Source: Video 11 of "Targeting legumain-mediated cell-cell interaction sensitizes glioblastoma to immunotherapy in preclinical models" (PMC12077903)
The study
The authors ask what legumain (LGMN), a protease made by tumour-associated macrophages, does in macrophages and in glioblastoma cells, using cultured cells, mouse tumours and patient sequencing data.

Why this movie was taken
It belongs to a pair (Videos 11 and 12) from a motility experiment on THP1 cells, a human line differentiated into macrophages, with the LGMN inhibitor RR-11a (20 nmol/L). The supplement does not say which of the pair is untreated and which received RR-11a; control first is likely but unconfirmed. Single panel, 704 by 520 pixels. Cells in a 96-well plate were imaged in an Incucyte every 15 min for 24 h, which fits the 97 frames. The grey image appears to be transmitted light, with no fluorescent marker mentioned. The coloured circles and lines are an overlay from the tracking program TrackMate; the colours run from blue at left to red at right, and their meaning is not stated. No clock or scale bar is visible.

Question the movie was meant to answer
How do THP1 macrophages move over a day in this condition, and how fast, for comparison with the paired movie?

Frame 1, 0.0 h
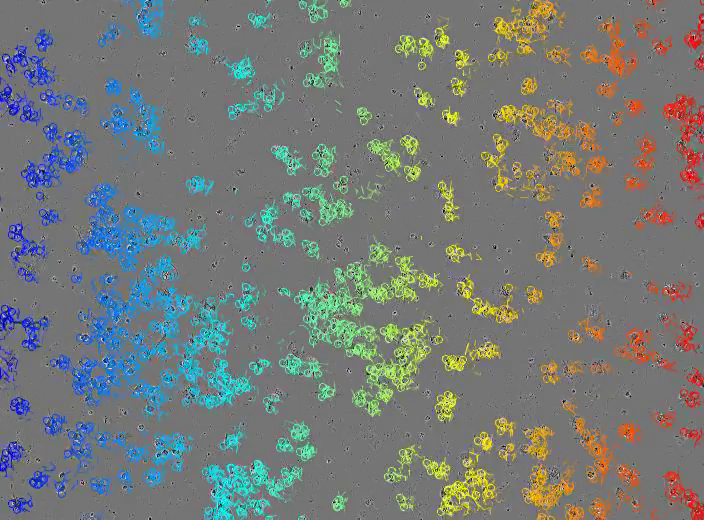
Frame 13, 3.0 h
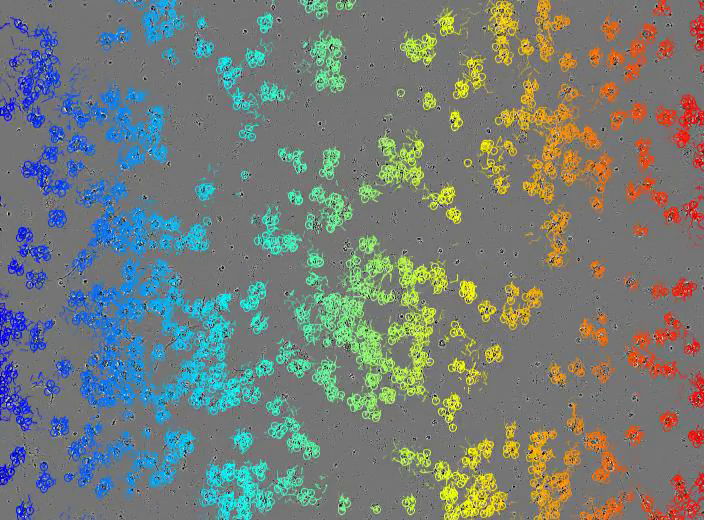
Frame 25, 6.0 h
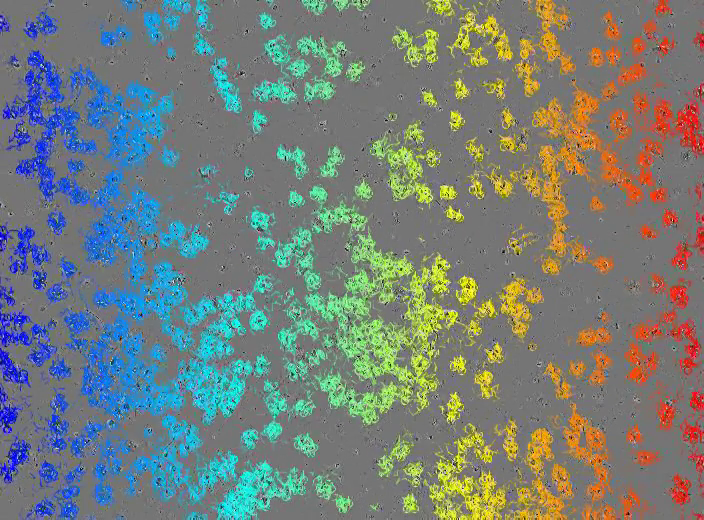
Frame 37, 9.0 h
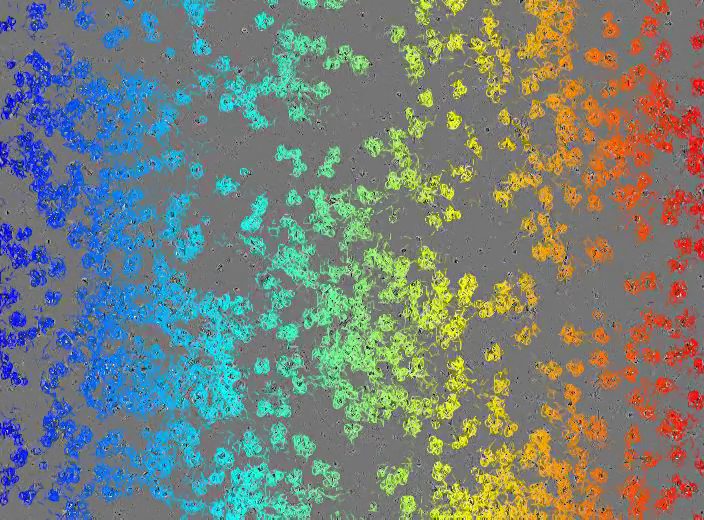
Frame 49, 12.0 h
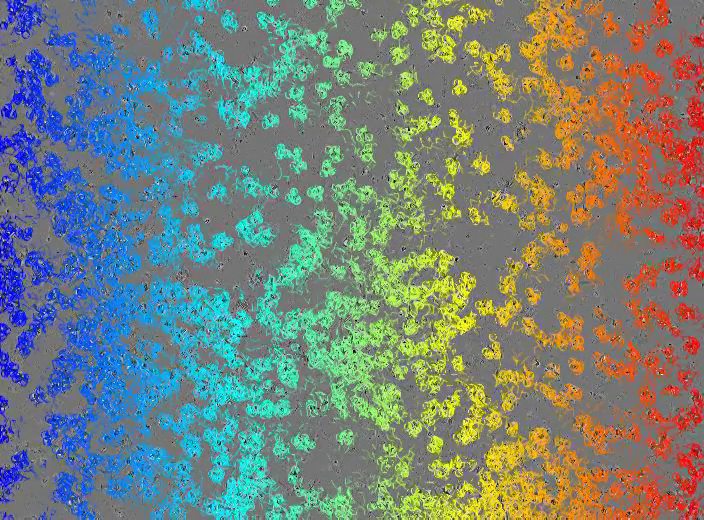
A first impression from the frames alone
Marked ground triples in 22 h, faster than cell division could plausibly explain. Frames: marked ground climbs steadily from about 27% to 86%, while separate bodies move little, do not clearly enlarge, and new ground appears beside existing cells. Knowledge: differentiated THP1 cells largely stop cycling. Inference: if area were proportional to cell number, this would need about 1.7 doublings in 22 h, one every 13 h, and overlap would make the real requirement steeper. That is fast even for a cycling THP1 culture. So another process must contribute: cells dispersing from stacked clumps, spreading into thin sheets inside patches, growing texture that adds circles per cell, or a drifting detection threshold. Any of these would bias track number and speed.

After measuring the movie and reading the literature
Marked ground triples, but circles are not cells
In this 24-hour movie the ground marked by the tracking program grows at least threefold by two of three measures, and all five other movies opened also fill up, but the marks are several circles and trails per cell, so the movie cannot say how much is new cells, spreading or overlay, and the paper itself plots rising cover as proliferation.

The growth is real as marked ground. Coloured pixels climb from 18% to 70% by frame 89 and a filled mask from 22% to 83% by frame 73. The loosest mask gives only 2.5-fold. All 5 other movies rise too, 3 with nearly the same curve; Videos 10 and 12 start more than twice as covered.

The cause was not tested: there are no nuclei to count, no raw frames, and my circle counter failed its control. The reader's inference is therefore partly supported. Area doubles in about 10 h after the first two hours, and in 5 h during them. This is quick for THP1, and PMA is known to cut S-phase entry. However, another study finds cyclin A still high after PMA, so fast division cannot be ruled out.

Did bodies enlarge? The median isolated body rises from 189 px (n=84) to 239 px (n=53) by frame 9 and is back near 182 at frames 49-61 (n=46 and 21), within broad quartiles. One stationary group grew from 346 to 537 px by frame 21 and then stayed level. This may be early spreading. It may equally be track trails filling up, because trails drawn in both time directions would be short at the start and end; the final dip in cover fits that. I could not separate them. Later on, constant body size with rising cover points to more bodies or more marks per body. New ground lies mostly beside old ground in 6 of 6 early intervals, which suits division, short moves and jittered outlines alike. Lone bodies wear about 3-5 circles by eye.

Video 5, labelled primary BMDM, grew just as fast, so nothing here is special to THP1 and I have no non-growing control.

The paper already shows rising THP1 cover as proliferation and most cells divided by dye dilution after three days. It disagrees with the premise that these cells stop cycling. That area mixes movement with division is a published caution. What is left is a warning for the speed plot in Supplemental Figure 1L. Both THP1 inhibitor pairs differ twofold in starting cover, and the field shifts by a median 2.0-2.5 px per frame in 4 of 4 sparse movies. I did not recompute speeds, and a shift common to both groups would not by itself make a difference. A nuclear dye, drift correction and density-matched wells would settle it.

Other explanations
1. Division alone (about 18%): would need unusually fast cycling; not excluded, because no cells were counted. 2. Spreading alone (about 4%): against, bodies isolated at frames 49-61 are not larger, though spread cells inside patches were not measurable. 3. Drifting detection, texture or trails alone (about 8%): texture rises and trails add area, but real cells fill bare ground by frame 97. 4. Cells moving or settling into the field (about 5%): some bodies enter gaps; only 1% of new ground is beyond 20 px, but cells settling beside others would escape this test. 5. Field jumps: real, transient, excluded as cause of the trend.

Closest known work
Nearest: PMC12077903 (source, opened): THP1 cover rises and is plotted as proliferation; what is left is only the warning about what the overlay measures in this movie. PMC4506581 (opened): Incucyte vacant-area measures do not separate motility from proliferation; same caution, PC-3 scratch assays. PMC7347797 (opened): after PMA fewer than 10% of THP-1 have DNA content between 2N and 4N by 24 h, with a possible resistant subset; speaks against fast division; no cover measured. PMC4660839 (opened): wild-type THP-1 cyclin A high two to four days after PMA treatment, so arrest can be incomplete; no tracking. PMC6599268 (abstract only): contrast artefacts make label-free segmentation hard.

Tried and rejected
Ring filter to count circles: failed its positive control, no number from it used. Area divided by isolated-body area: dropped late, 11 isolated bodies or fewer in frame 73 and mostly fewer after. BMDM Video 5 as slow-growing control: grew equally fast, which counts against reading the rise as something special to THP1. Shared fields between six movies at frame 1: none, correlation 0.10-0.13 against 0.74-0.81 within a movie. Horizontal field shifts agree among Videos 5, 9, 11, 13 (r 0.91-0.98, 6 of 6 pairs) while vertical ones do not (r -0.07 to 0.31); consistent with different wells of one session, not informative about cell identity.

